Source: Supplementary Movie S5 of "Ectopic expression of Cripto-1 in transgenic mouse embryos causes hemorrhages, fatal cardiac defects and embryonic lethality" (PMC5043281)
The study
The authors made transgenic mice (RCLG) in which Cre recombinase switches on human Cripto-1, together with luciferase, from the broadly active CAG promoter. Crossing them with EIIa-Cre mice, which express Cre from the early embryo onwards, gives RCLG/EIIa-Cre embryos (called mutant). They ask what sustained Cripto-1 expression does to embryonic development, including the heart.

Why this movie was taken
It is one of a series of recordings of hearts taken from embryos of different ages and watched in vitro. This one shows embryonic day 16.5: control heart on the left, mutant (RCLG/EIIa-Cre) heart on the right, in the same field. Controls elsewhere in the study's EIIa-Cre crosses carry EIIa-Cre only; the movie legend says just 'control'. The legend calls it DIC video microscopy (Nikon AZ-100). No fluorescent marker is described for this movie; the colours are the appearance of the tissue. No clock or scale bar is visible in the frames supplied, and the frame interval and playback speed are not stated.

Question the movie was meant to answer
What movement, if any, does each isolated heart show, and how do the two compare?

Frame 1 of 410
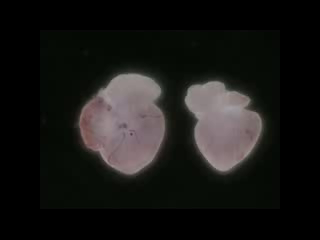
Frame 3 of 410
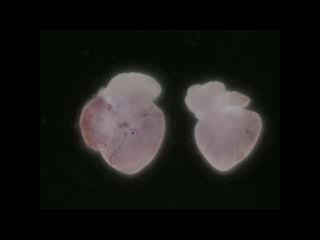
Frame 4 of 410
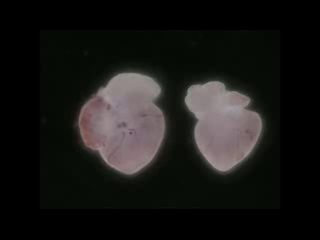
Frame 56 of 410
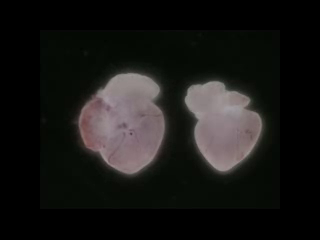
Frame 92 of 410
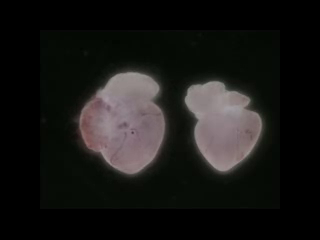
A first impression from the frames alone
The mutant's atria and ventricle are both silent while the control beside it beats about 36 times. Seen: the mutant's lobes, ventricular margin, apex and surface patches keep their position from start to end, with no motion in time with the control and no separate rhythm. Established: in simple atrioventricular block the atria keep beating, and an embryo whose heart never pumps does not normally survive to E16.5. Inference: pacemaker failure or general muscle failure fits better than atrioventricular block, and the heart probably beat earlier and stopped late. The mutant's clean outline and ordinary heart shape argue weakly against long-dead, degraded tissue. Death before dissection and handling damage remain possible.

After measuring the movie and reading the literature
Mutant mouse heart shows no beat when isolated
In this movie one isolated heart from a Cripto-1 mouse embryo shows no detectable beat, upper chambers included, while the normal heart beside it beats about 36 times; the paper already reports this lack of beating.

What cannot be tested here comes first: no record exists of this heart in utero, under pacing, or with voltage, calcium or viability signals, so the movie cannot show why it is still.

What is seen is simple. One control and one Cripto-1-expressing E16.5 heart lie in one dish. The control contracts about 36 times, irregularly and with slowing. In the mutant, 5 of 5 regions, atrial lobes included, show high-pass displacement of at most 0.005 px SD, against 0.09-0.43 px in the control. Averaging on 25 control beats leaves 0.0016 px or less in 4 of 4 regions tested. Slow drift below 0.3 px is present.

Compression matters. Most of the mutant is unchanged between refreshes at frames 3, 141 and 281. Artificial beats added and re-encoded were recovered at 0.1 px and obvious at 0.2 px, using a stand-in codec and known timing. The real mutant's median block motion (0.017 px) lies between the simulated 0 and 0.1 px cases. A beat above about 0.2 px should have shown; a faint one may be hidden.

The contrast repeats in 5 of 5 other movies opened, giving 6 of 6 still mutants, five with EIIa-Cre and one with another Cre; S6 was not opened. Against a simple genotype reading, the S1 control stops from about frame 85 to the end; S3 ends in a shorter, less telling pause. Isolated normal hearts can therefore fall silent here.

Still atria argue against simple atrioventricular block, as the first reader said. Pacemaker failure is untested. Muscle failure has indirect support: E14.5 ventricular cells without visible striation and reduced cardiac genes up to E15.5. Neither was shown at E16.5 or, for striation, in atria. Survival to E16.5 implies earlier pumping (established knowledge), yet mutants filmed from E12.5 are also still, so 'stopped late' is not shown. Arrest on isolation remains possible, as does recent death, although the apparent donor in Fig. 3 is small and not visibly macerated.

The paper reports the result in its abstract and in a Results section citing this movie, as 'lack of heartbeat' and 'barely detectable' beating, and offers the muscle explanation. Ncx1-null embryos are a known silent-heart precedent. What is left is a detection limit and an open question, how these embryos reach E16.5. It is not a new finding, and I score it low.

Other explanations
1) A living heart arrested by isolation, cooling, delay or handling (about 25%). For: the S1 control stops; passages I read give no medium, temperature or delay for heart recording; embryos for fluorescence imaging were dissected into ice-cold PBS. Against: 6 of 6 mutants still while 6 of 6 controls beat, and the S5 control keeps beating to the end.
2) Embryo already dead (about 13%). For: 51% (207/405) of E14.5-E17.5 mutants were resorbed. Against: the heart pair appears to be the one in Fig. 3 (my visual match), whose donor is small but not visibly macerated or haemorrhagic. Recent death remains possible.
3) Pure pacemaker failure (about 4%): untested.
4) Compression hiding a beat (<3% for a beat above 0.2 px; fainter beats not excluded, and they would fit the main explanation).
5) Atrioventricular block (<1%): atria should beat.

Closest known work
Nearest: PMC5043281 (source, opened): same finding and explanation; nothing substantive is left as new, only a pixel-level detection limit, the atria named separately, and the S1 control's pause. PMC5607254 (opened passages): Ncx1-null mouse embryos never have a heartbeat or blood flow; same silent heart, but a gene loss studied at early stages. PMC4744011 (opened passages): Fhod3 loss disrupts cardiac myofibril maturation, lethal at E11.5; no Cripto-1. PMC4182046 (opened passages): Erbb2 mutants have an atrial electrical defect with hearts still beating when analysed. PMC4469290 (not opened, search text only): ectopic Noggin, small poorly beating hearts, death by E12.5.

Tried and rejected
Mutant motion locked to the control: none. Own slow rhythm: only filter ramps around refresh frames. Slow drift as contraction: not rhythmic, <0.3 px. Slow oscillation in S7 mutant PCA: displacement SD about 0.01 px, uncorrelated with control (|r|<0.08); treated as compression noise, not proved. First codec simulation gave no output; rerun. No other Cripto-1 gain-of-function mouse heart recording found. The first draft overstated the S3 control pause and control regularity of evidence; both narrowed.

